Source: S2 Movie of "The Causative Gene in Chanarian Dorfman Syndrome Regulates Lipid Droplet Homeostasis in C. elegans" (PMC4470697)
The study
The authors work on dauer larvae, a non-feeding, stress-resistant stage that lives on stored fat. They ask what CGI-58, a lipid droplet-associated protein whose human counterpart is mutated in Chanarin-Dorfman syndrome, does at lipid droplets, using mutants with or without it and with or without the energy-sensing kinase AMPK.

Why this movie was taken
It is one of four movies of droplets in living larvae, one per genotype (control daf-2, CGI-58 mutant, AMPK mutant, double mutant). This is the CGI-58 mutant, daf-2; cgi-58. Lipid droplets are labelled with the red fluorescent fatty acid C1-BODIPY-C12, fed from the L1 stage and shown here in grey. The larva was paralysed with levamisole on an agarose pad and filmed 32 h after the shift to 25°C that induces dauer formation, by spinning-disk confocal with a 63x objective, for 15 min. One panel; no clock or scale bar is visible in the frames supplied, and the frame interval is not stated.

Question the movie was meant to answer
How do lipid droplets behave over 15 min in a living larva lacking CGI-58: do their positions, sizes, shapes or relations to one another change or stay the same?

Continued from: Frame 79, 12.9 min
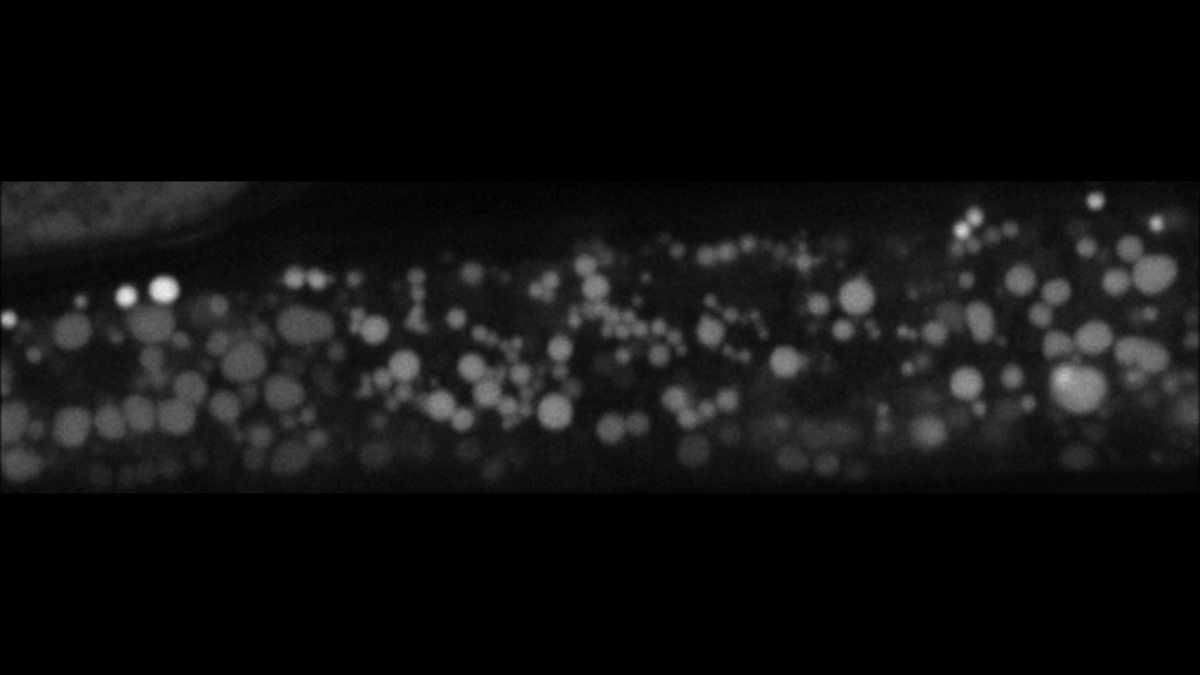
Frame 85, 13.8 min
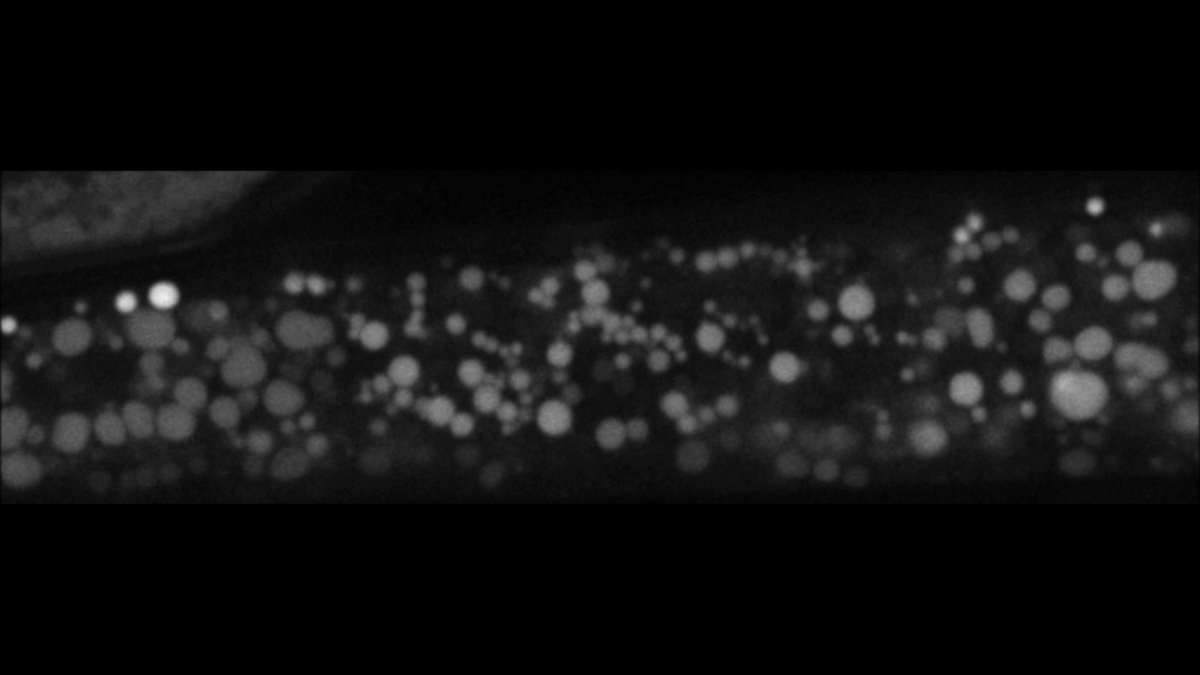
The fat store stays in place, with droplets near the large spotted one keeping their neighbours and sizes, and no new merging visible. The strongly labelled spot on that droplet stays sharp at 12.9 min, then loses contrast by 13.8 min without vanishing. Dye spreading after a fusion could explain this, but the separate, strongly labelled small droplets at the nearby tissue edge dim by about a fifth in the same image, while droplets elsewhere brighten. A slight change of focal depth therefore explains it better.

The possible fusion product beside the spotted droplet has not rounded up. It keeps the dent it has had since it appeared, on the side where a small droplet lies against it, so that neighbour may be holding it out of shape. No boundary returns across it, even with the change of depth, which would be expected to reveal two stacked droplets. Most contacts, including those of the angular droplet wedged between its neighbours, clearly remain unfused without CGI-58, so any coalescence is uncommon.

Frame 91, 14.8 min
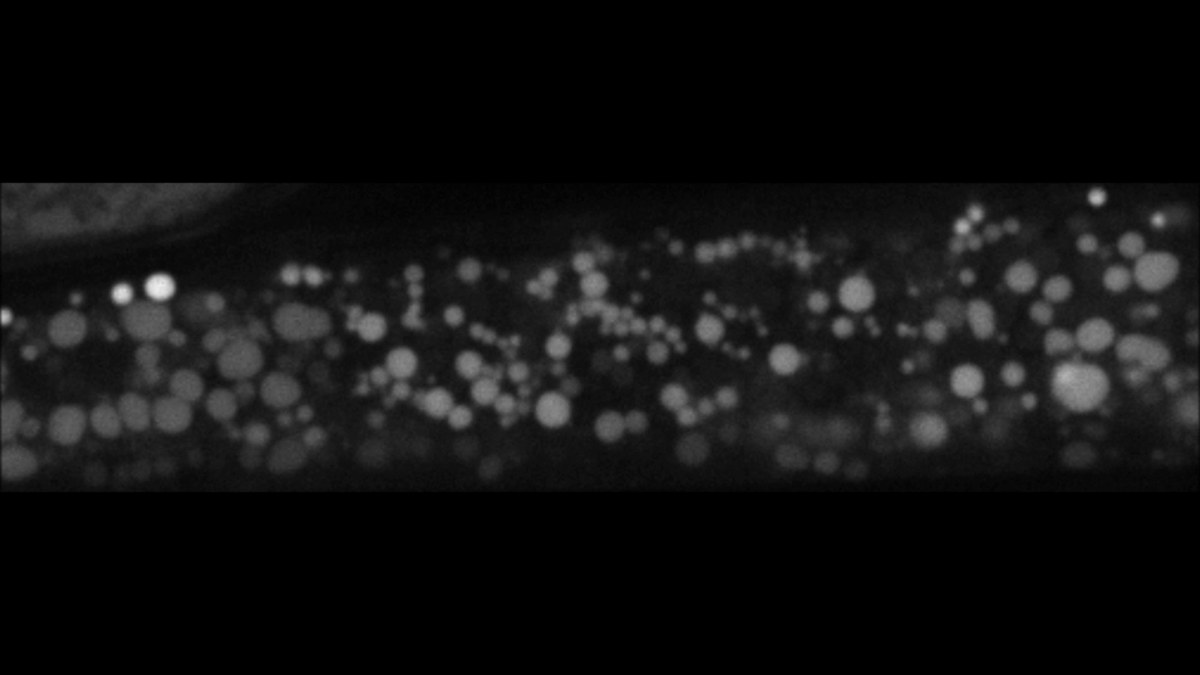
The fat store ends the recording much as it began, with no clear new merging, splitting or shrinkage. The larva shifts and lengthens very slightly, by about 0.5%, in this last minute, and the droplets follow the tissue without changing neighbours. Around the droplet-free space, even closely packed large droplets keep separate outlines, and the strongly labelled droplets at the tissue edge have not shared their C1-BODIPY-C12 with the dim one beside them.

The strongly labelled spot is still visible on its large droplet, slightly clearer than at 13.8 min, which supports a focus change over fusion. The recent fusion product beside it stays elongated and dented, with no internal boundary. The older product has relaxed a little over the recording, from about 1.8 to 1.6 times as long as wide. A body that stays single and slowly becomes rounder meets two of the criteria used for droplet fusion in cultured cells (PMC3009727).

Over 15 min without CGI-58, most droplets therefore keep their places, sizes and neighbours, with at most rare coalescence. Whether CGI-58 loss causes those mergers needs the control movie, and slow lipolysis would need hours of measurement.

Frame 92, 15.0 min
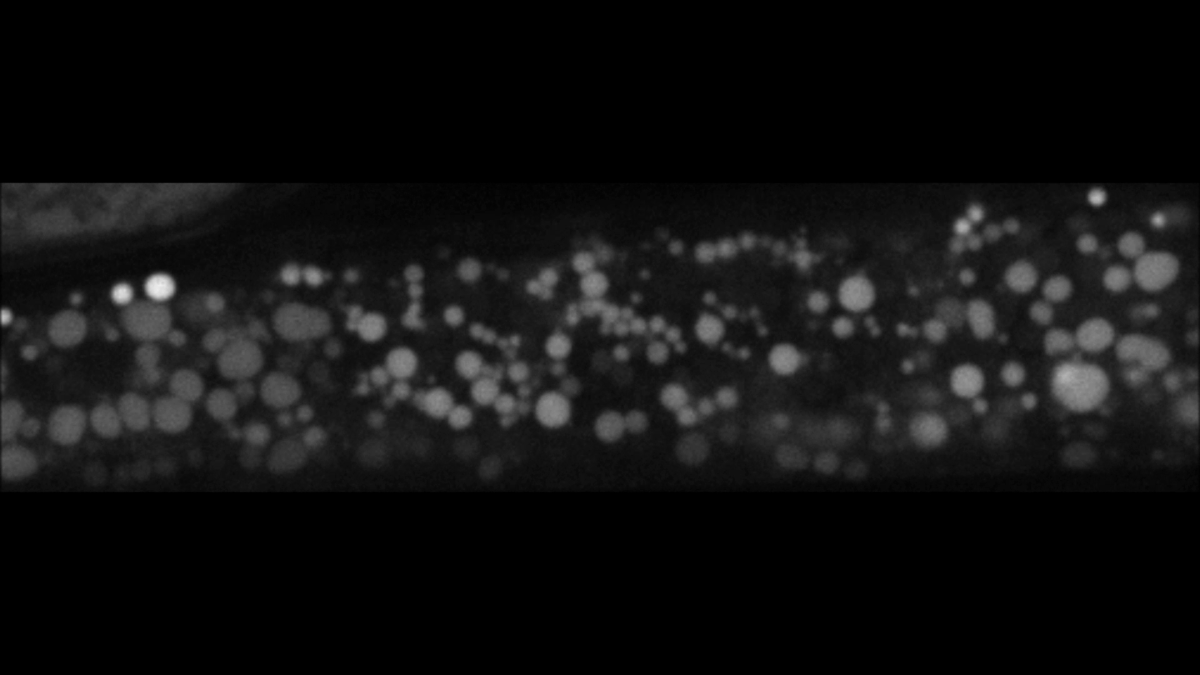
No new biology can be read from these last seconds. The recording renews its picture only once a minute, and this frame repeats the state at 14.8 min, so the stillness of the droplets here is not evidence that they are held.

The minute-by-minute images give a fairer test. A micrometre-sized droplet loose in water would wander several of its own diameters in a minute by thermal motion alone. From one minute to the next, even small, apparently isolated droplets have typically shifted relative to their neighbours by less than a tenth of their diameter. They are therefore probably caged by dense cytoplasm or tethered to ER or cytoskeleton, and this restraint does not require CGI-58. Holding droplets still would also limit new encounters, so any coalescence would mostly involve existing neighbours, as in the two probable events seen earlier.

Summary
This daf-2; cgi-58 larva stores fat for dauer in lipid droplets, oil cores whose monolayers keep most neighbours separate even in contact. CGI-58 sits on that surface and in mammals co-activates the lipase ATGL. At 0.0 min, large droplets, clusters of small ones and a few strongly labelled droplets at the tissue edge are all present. Most keep their places, sizes and neighbours throughout, probably caged by cytoplasm or tethered to ER or cytoskeleton. The exceptions lie in one part of the larva. A large and a smaller droplet coalesce between 1.0 and 2.0 min, and two similar-sized droplets between 10.9 and 11.9 min. Each pair gives one evenly labelled, elongated body, shorter than the pair but of similar area, that lasts to the end. A faint small droplet beside a large one also vanishes between 3.9 and 4.9 min, by merger or by leaving the section. I saw no gradual shrinking before either fusion, so coalescence fits better than slow lipid transfer, although one image per minute cannot time it. No widespread droplet loss suggests rapid lipolysis, though slow turnover would not show.

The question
Most droplets lacking CGI-58 stay unchanged in position, size and shape for 15 min, but relations between a few change: two pairs very probably fuse. The 0.0 and 2.0 min frames bracket the first event, and 10.9 and 12.9 min the second; 14.8 min shows that both products last. The movie answers the question well for this larva. One optical section cannot fully exclude droplets sliding over one another, but the boundaries disappear and do not return. In the companion movies, the AMPK; CGI-58 double mutant shows at least three similar abrupt mergers, while I found no clear one in the daf-2 control or the AMPK mutant. That pattern fits a role for CGI-58 in keeping droplets apart. It rests on one larva per genotype, and the control larva moves more and already contains lobed droplets, so counts from several larvae are needed.

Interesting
1. The products round very slowly: the first goes only from about 1.8 to 1.6 times as long as wide in 13 min, whereas fusing droplets in cultured cells become one sphere in about 100 s (PMC3009727). Surplus monolayer lipid, confinement or incomplete merging could explain this; the second product is dented where a small droplet lies against it. The slowness is clear; its cause is uncertain. Fast z-stacks with a monolayer marker, measuring volume before and after and any remaining partition, would test it.

2. Both probable fusions occur in one region, while tightly packed droplets around the droplet-free space stay separate. Local monolayer composition or coat proteins might set fusion competence. Confidence is low with two events; mapping fusions across larvae with tagged coat proteins would test this.

3. Strongly labelled edge droplets stay much brighter than their dim neighbours, so their dye does not visibly equilibrate. They may lie in different cells or hold different lipids. The contrast is clear, its cause is not. Tissue-specific membrane markers and photobleaching single droplets would separate cell boundaries from slow exchange.

